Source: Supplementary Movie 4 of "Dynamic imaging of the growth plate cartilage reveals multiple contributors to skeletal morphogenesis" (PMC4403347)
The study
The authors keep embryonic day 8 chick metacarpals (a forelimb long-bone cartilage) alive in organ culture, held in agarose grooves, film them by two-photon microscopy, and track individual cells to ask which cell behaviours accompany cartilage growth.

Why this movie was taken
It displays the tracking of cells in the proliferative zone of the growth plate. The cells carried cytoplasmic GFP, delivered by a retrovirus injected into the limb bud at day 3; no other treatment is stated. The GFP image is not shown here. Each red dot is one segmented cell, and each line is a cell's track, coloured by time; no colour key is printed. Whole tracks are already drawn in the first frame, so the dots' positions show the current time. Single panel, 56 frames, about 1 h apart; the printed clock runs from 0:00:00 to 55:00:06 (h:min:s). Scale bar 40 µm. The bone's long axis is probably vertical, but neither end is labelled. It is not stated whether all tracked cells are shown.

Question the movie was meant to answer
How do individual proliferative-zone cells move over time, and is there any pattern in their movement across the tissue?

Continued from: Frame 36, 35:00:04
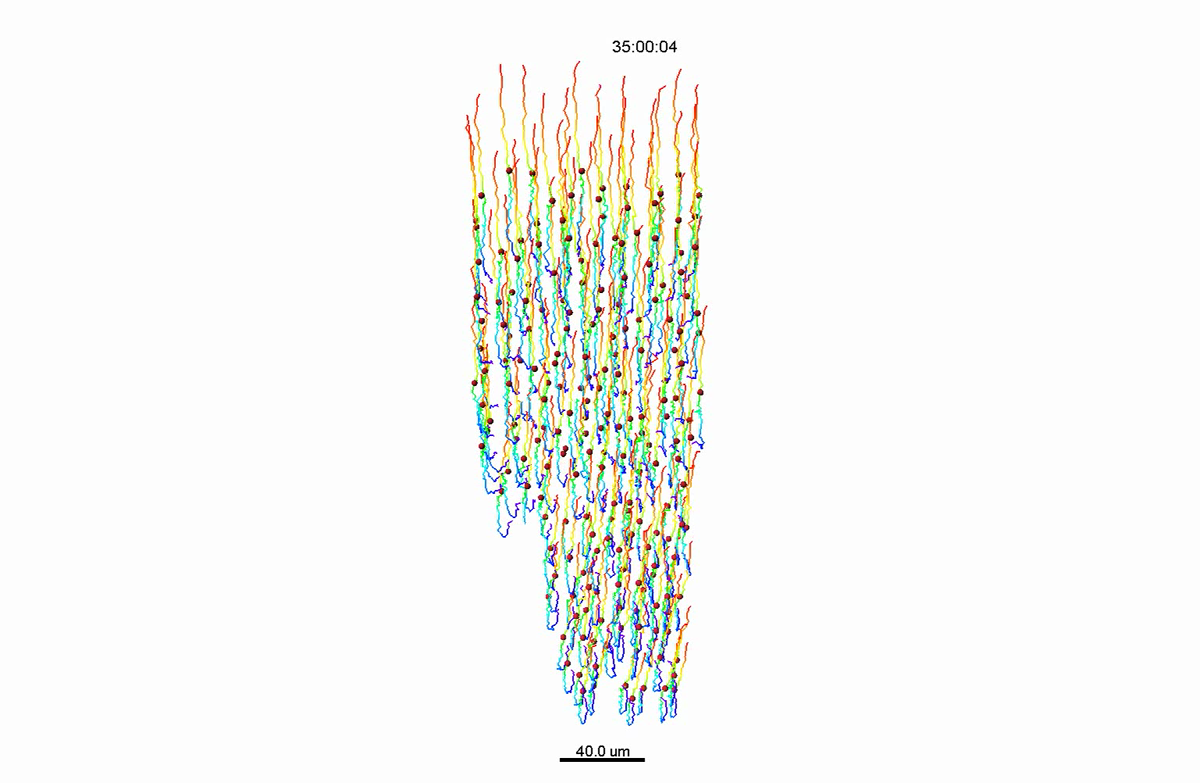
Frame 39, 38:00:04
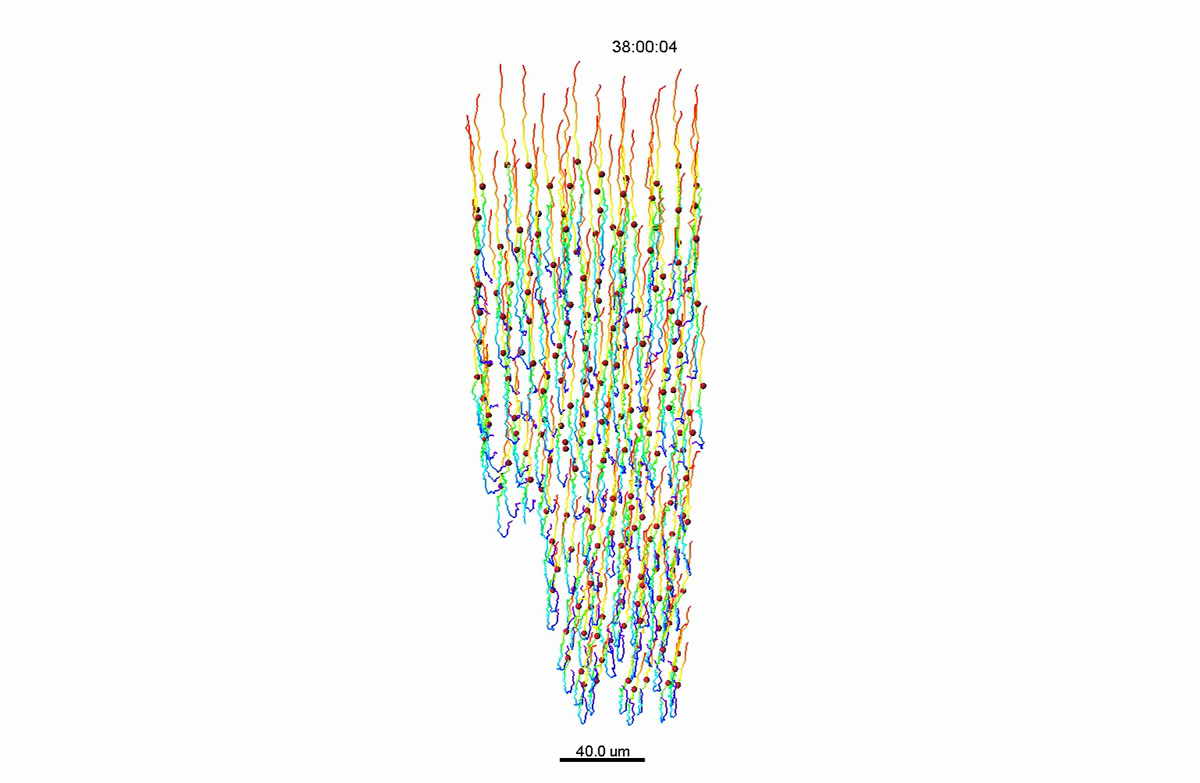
The chondrocytes are being carried toward the upper end faster again, but the cartilage between them lengthens only slightly. Over these three hours, upper cells rise 4 to 5 µm, mid-block cells about 3 to 4 µm and lower-edge cells about 2 to 3 µm, or roughly 1.4 µm per hour at the top and 0.9 at the bottom. The difference of 1.5 to 2 µm puts elongation at 0.2 to 0.3% per hour, too close to single-cell jitter to call an increase.

Most of the added speed is therefore shared, as expected if cartilage below is expanding or the explant is creeping. Upper cells now edge left and lower ones right by about 1 µm, and the right flank still rises slightly more than the left, though by less than before, so I cannot tell rigid tilt from gentle bending or shear.

Leading upper cells still have about 44 µm of drawn track, against roughly 20 µm for the lower-right cells I can follow. That previews renewed stretching, not slippage alone.

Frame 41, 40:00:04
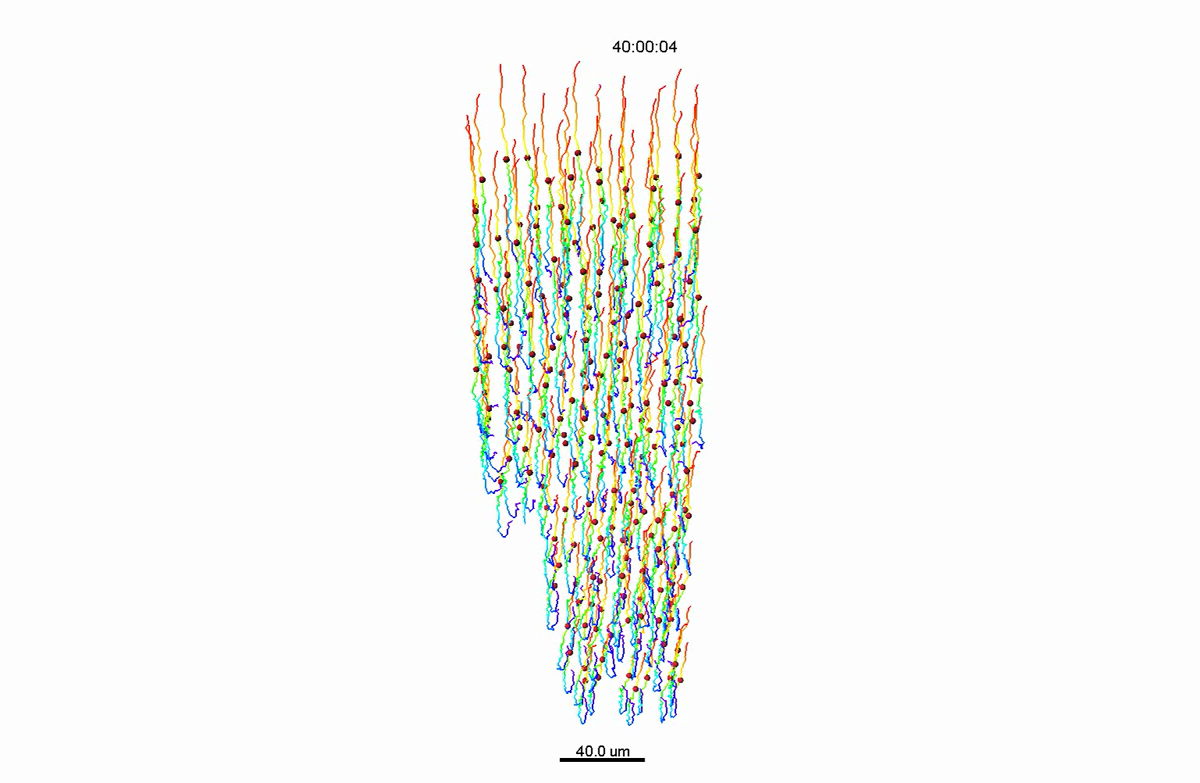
The cartilage may be starting to lengthen faster again. Over these two hours, upper chondrocytes rise about 3 to 4 µm, mid-block cells about 2.5 to 3 µm and those I can follow at the lower edge about 1.5 to 2 µm. The top has quickened from roughly 1.4 to 1.7 µm per hour while the bottom stays near 0.9. The gain of about 1.5 to 2 µm suggests elongation near 0.3% per hour, against 0.2% before, but the rise is within single-cell jitter.

Unlike the earlier shared speeding-up, the added movement now lies mainly toward the top. Slippage would speed both ends, so growth inside the block is a better explanation, probably from matrix deposition or cell enlargement. Width and traceable neighbour order hold, so the gain remains lengthwise, with slight skew persisting. Leading cells have about 44 µm left in 15 hours against some 17 µm at the lower right, so stronger stretching should follow.

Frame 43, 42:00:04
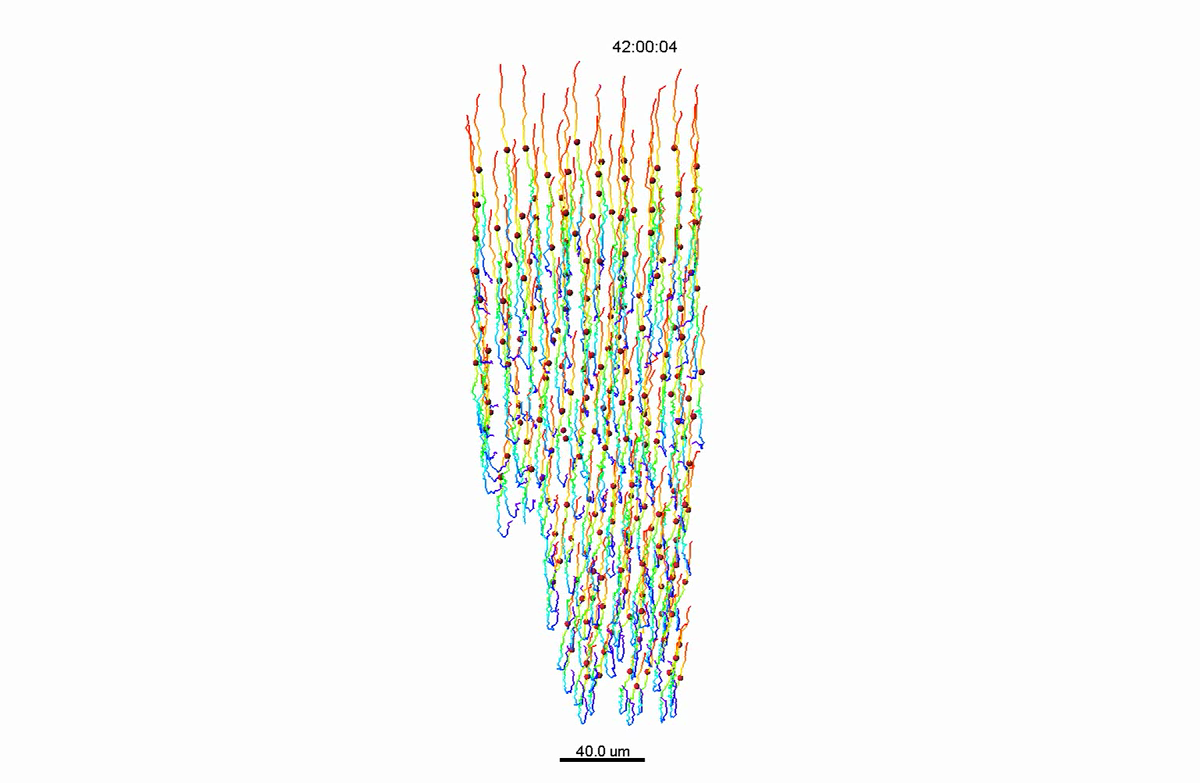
The cartilage is now lengthening faster, so the pickup I could only suspect two hours ago looks real. Upper chondrocytes rise about 4 to 5 µm, mid-block cells about 3 to 4 µm and those I can follow at the lower edge about 1 to 2.5 µm. The top has quickened to about 2.2 µm per hour while the bottom stays near 1, so the block gains about 2.5 µm, or about 0.5% per hour. Travel is similar in both hours, which argues against a single slip.

Because the gain again grows with position along the axis, expansion spread through the block explains it better than movement of the whole explant. New matrix or cell enlargement is the likely source, though release from resistance in the agarose could add to it. Width scarcely changes and the slight leftward skew of the upper cells persists. Leading cells still have about 39 µm to cover in 13 hours, about 3 µm per hour, so further acceleration is due.

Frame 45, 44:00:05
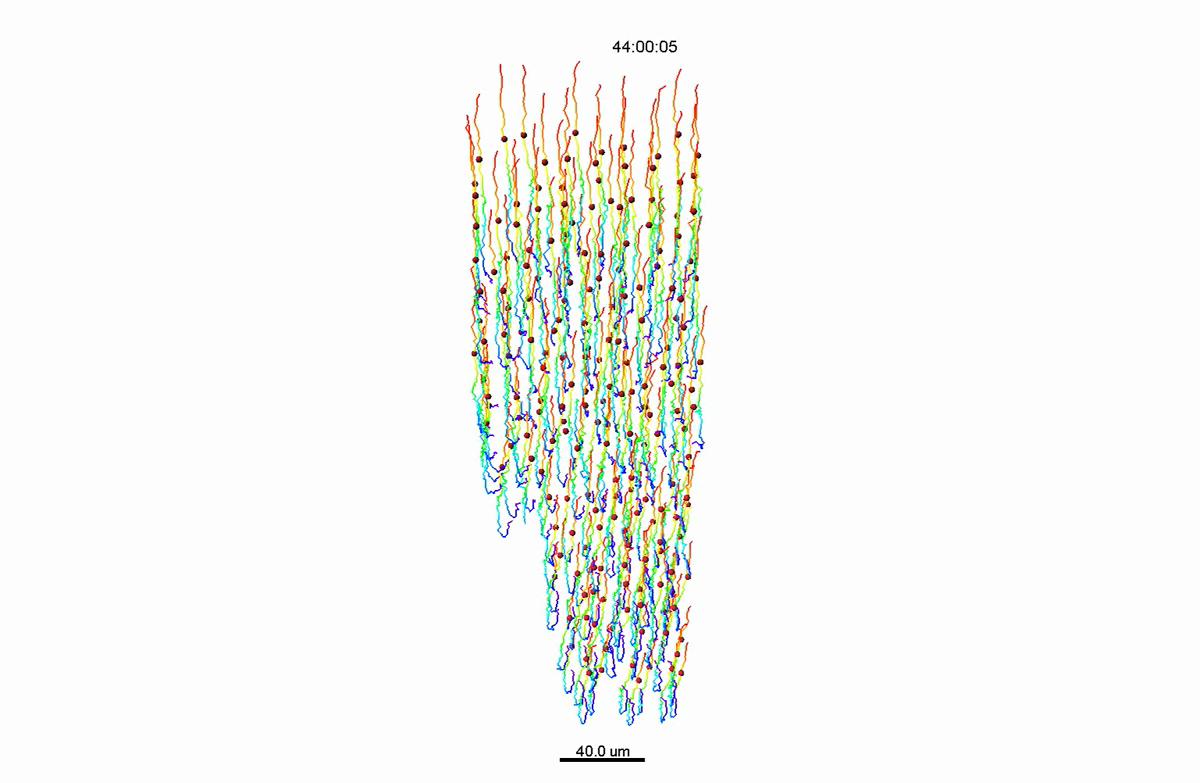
The cartilage is lengthening faster again, and its chondrocytes separate in proportion to their level. Over these two hours, upper cells rise about 6 µm, mid-block cells about 4 to 4.5 µm and those I can follow at the lower edge about 2 to 3 µm. The difference of about 3.5 µm means roughly 0.7% elongation per hour, against a little over 0.5% before. Travel is similar in both hours, so this is sustained expansion rather than a jolt.

The bottom also quickens a little, so some of the top's extra speed is shared, from growth below the block or creep of the explant. The gradient still requires stretch inside it, probably from matrix deposition or cell enlargement. Upper cells no longer edge left together and the flanks barely part, so the stretch stays lengthwise.

Leading cells have about 30 to 35 µm left in 11 hours, about 3 µm per hour, so much of the acceleration I called due has now arrived.

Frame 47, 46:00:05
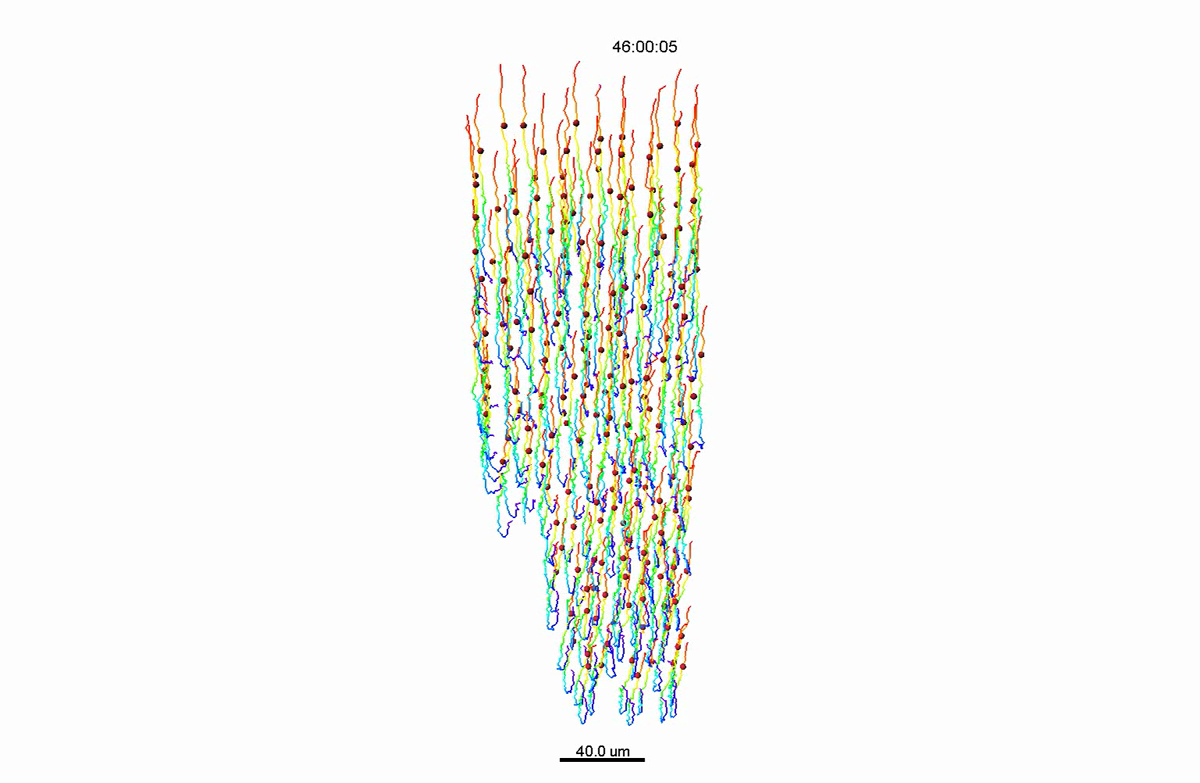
The cartilage holds its renewed lengthening, with no further speeding. Over these two hours, upper chondrocytes rise about 5 µm, those midway about 3 to 4.5 µm and those I can follow at the lower edge about 2 to 3 µm. The 2.5 to 3 µm difference keeps elongation near 0.6% per hour. Travel is again shared between both hours, and traceable neighbours keep their order, so the tissue still deforms as a connected whole.

The sampled block is now about 260 µm long, a quarter more than the 210 µm or so at the start, but only about 10 µm wider than its original 100 µm, with almost all of that width gained in the first eleven hours. Swelling equal in all directions cannot explain the later growth. Lengthwise cell enlargement, or matrix resisting sideways expansion, probably directs it, although the groove may also restrain the flanks.

Leading cells have about 25 to 29 µm left in nine hours, about 3 µm per hour, so a modest further rise in speed is still due.

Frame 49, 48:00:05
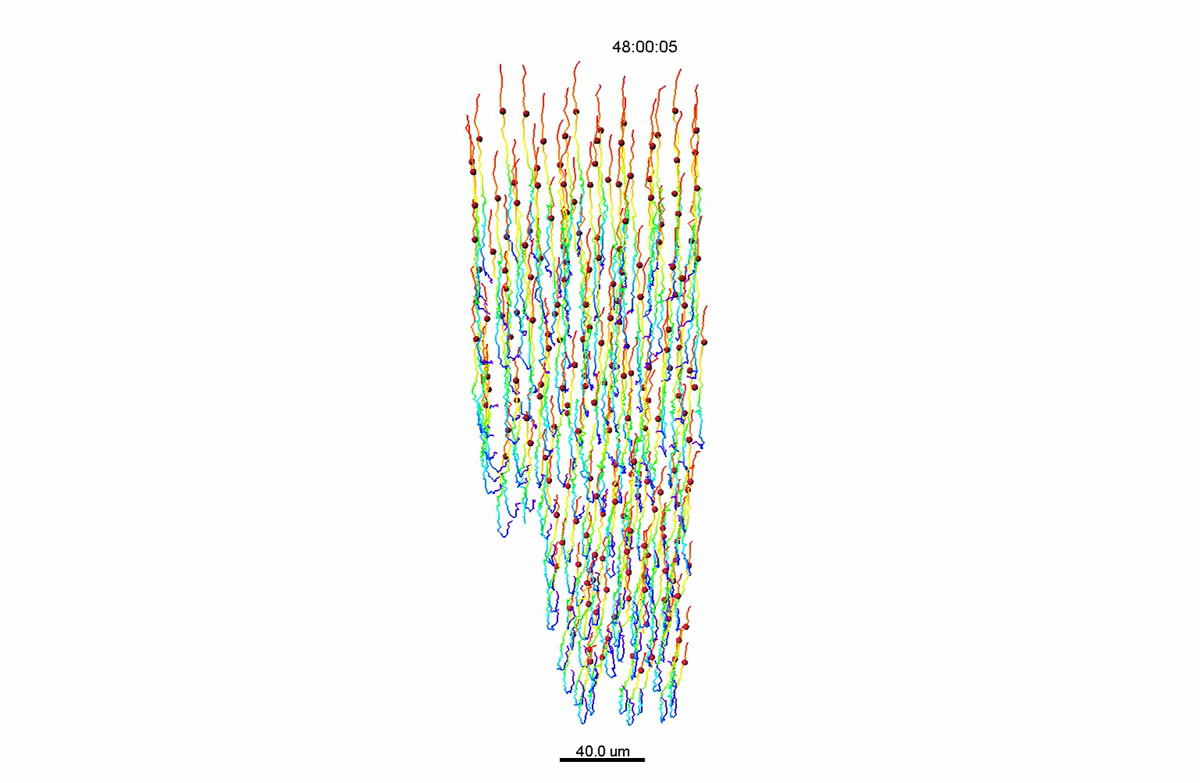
The cartilage is still lengthening strongly, and the modest extra speed I called due has largely arrived. Over these two hours, upper chondrocytes rise about 5 to 6.5 µm, most mid-block cells about 3 to 5 µm and those I can follow at the lower edge about 2 to 3.5 µm. The roughly 3 µm of stretch keeps elongation near 0.6% per hour, so much of the small gain at the top is not distinguishable from jitter or shared movement.

At mid-block, one left-flank cell rises only about 2 µm while a right-flank cell at a similar level rises nearly 6 µm. Such scatter could hide local rearrangement, uneven matrix deposition or segmentation error, but neighbouring cells do not follow the split, so it is no tissue-wide tilt.

Width holds. Lower cells edge right by about 1 µm, continuing the slight skew. Leading cells have about 20 to 24 µm left in seven hours, about 3 µm per hour, so roughly this pace should continue.

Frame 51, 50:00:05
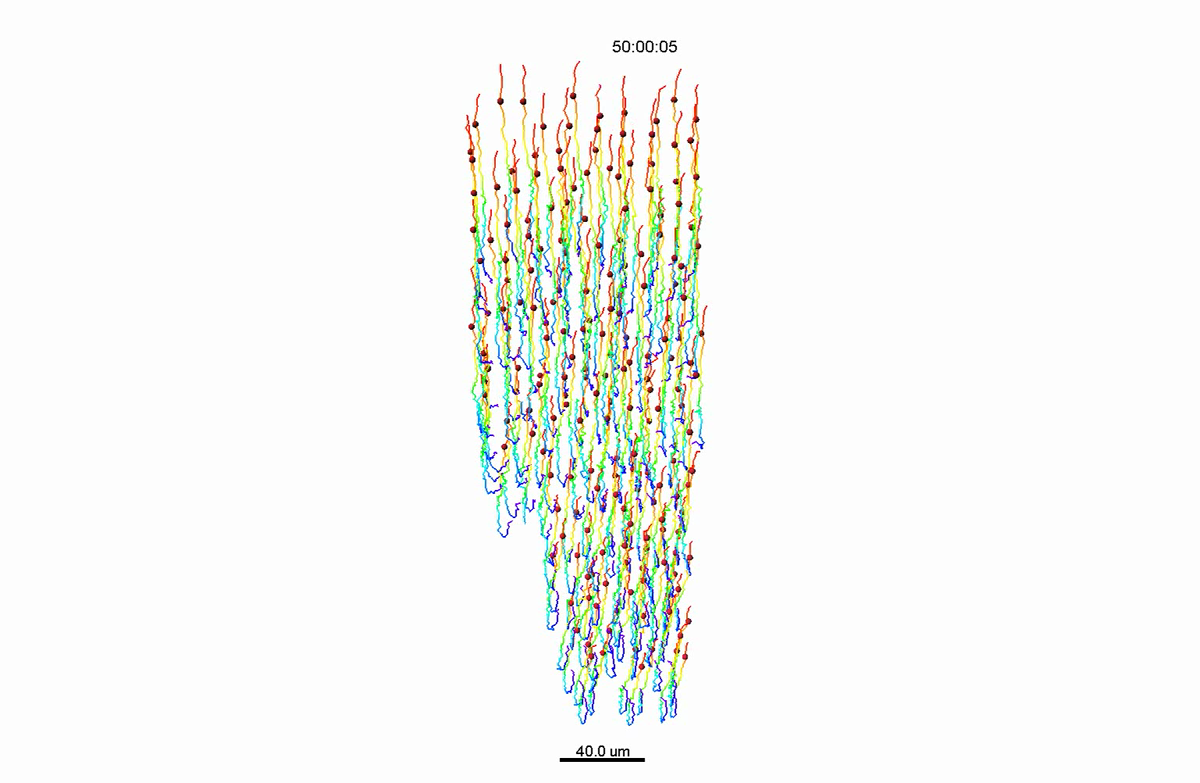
The cartilage is still lengthening at its renewed pace, as expected, by expansion spread along its axis. Over these two hours, upper chondrocytes rise about 5 to 7 µm, mid-block cells about 3 to 6 µm and those I can follow at the lower edge about 2 to 3 µm. The difference of roughly 3.5 µm is a little over 0.6% elongation per hour, indistinguishable from before. Travel is again shared between both hours, and the block now spans about 270 µm.

The mid-block split I noted has not persisted: a left-flank cell now rises about 6 µm and a right-flank cell at a similar level about 4.5 µm. That makes segmentation jitter or brief local adjustment likelier than lasting uneven growth.

Width holds, with upper cells edging left and lower ones slightly right by under about 1 µm. Sustained matrix deposition or cell enlargement remains the likely driver. Leading cells have about 14 to 18 µm left in five hours, so this pace should last to the end.

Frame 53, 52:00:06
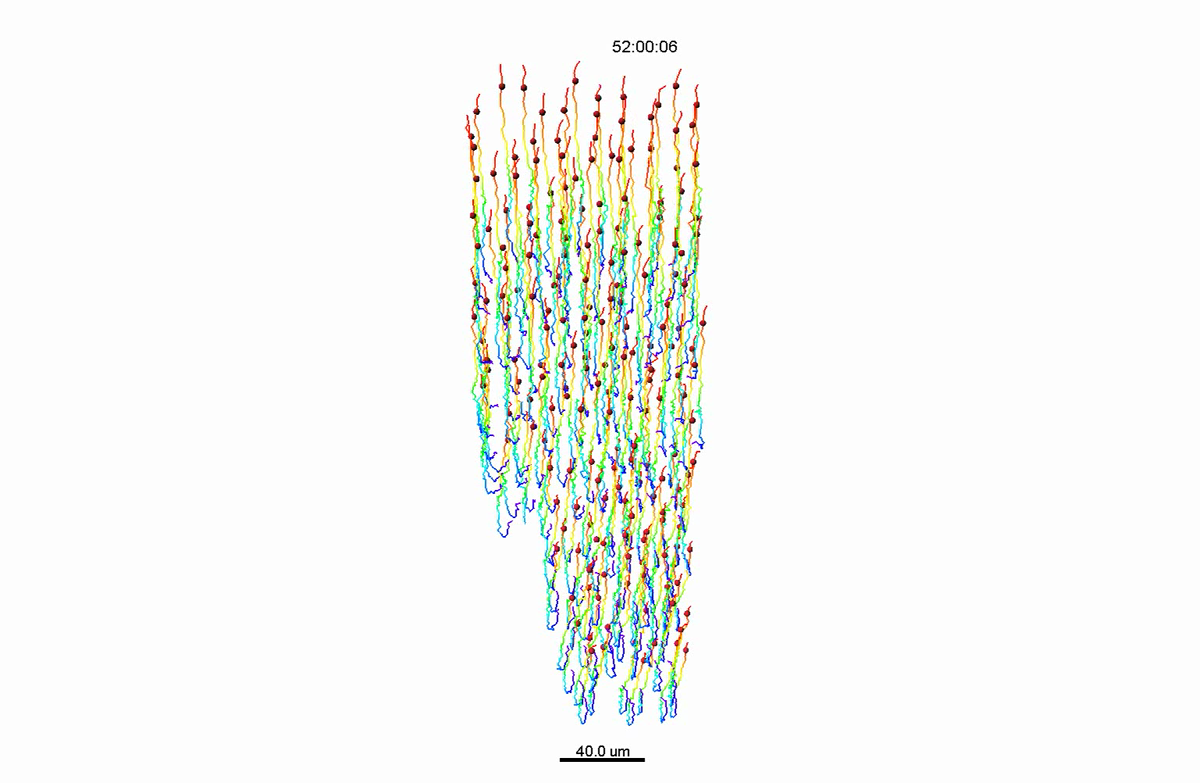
The cartilage is lengthening faster again, and its chondrocytes still separate in order along the axis. Over these two hours, upper cells rise about 7 µm, mid-block cells about 4 to 6 µm and those I can follow at the lower edge about 3 to 3.5 µm. The difference of roughly 4 µm lifts elongation to about 0.8% per hour, from about 0.6%, and both hours contribute about equally.

The lower edge moves only slightly faster than before, so a little of the top's extra travel is shared, either from expanding cartilage below or from creep of the explant. Most of the gain lies toward the top and requires expansion within the block, probably by matrix deposition or cell enlargement. Width nearly holds, so growth remains lengthwise.

Leading cells have about 8 to 11 µm left in three hours, against some 3 to 4 µm at the lower right, so graded stretching should continue to the end.

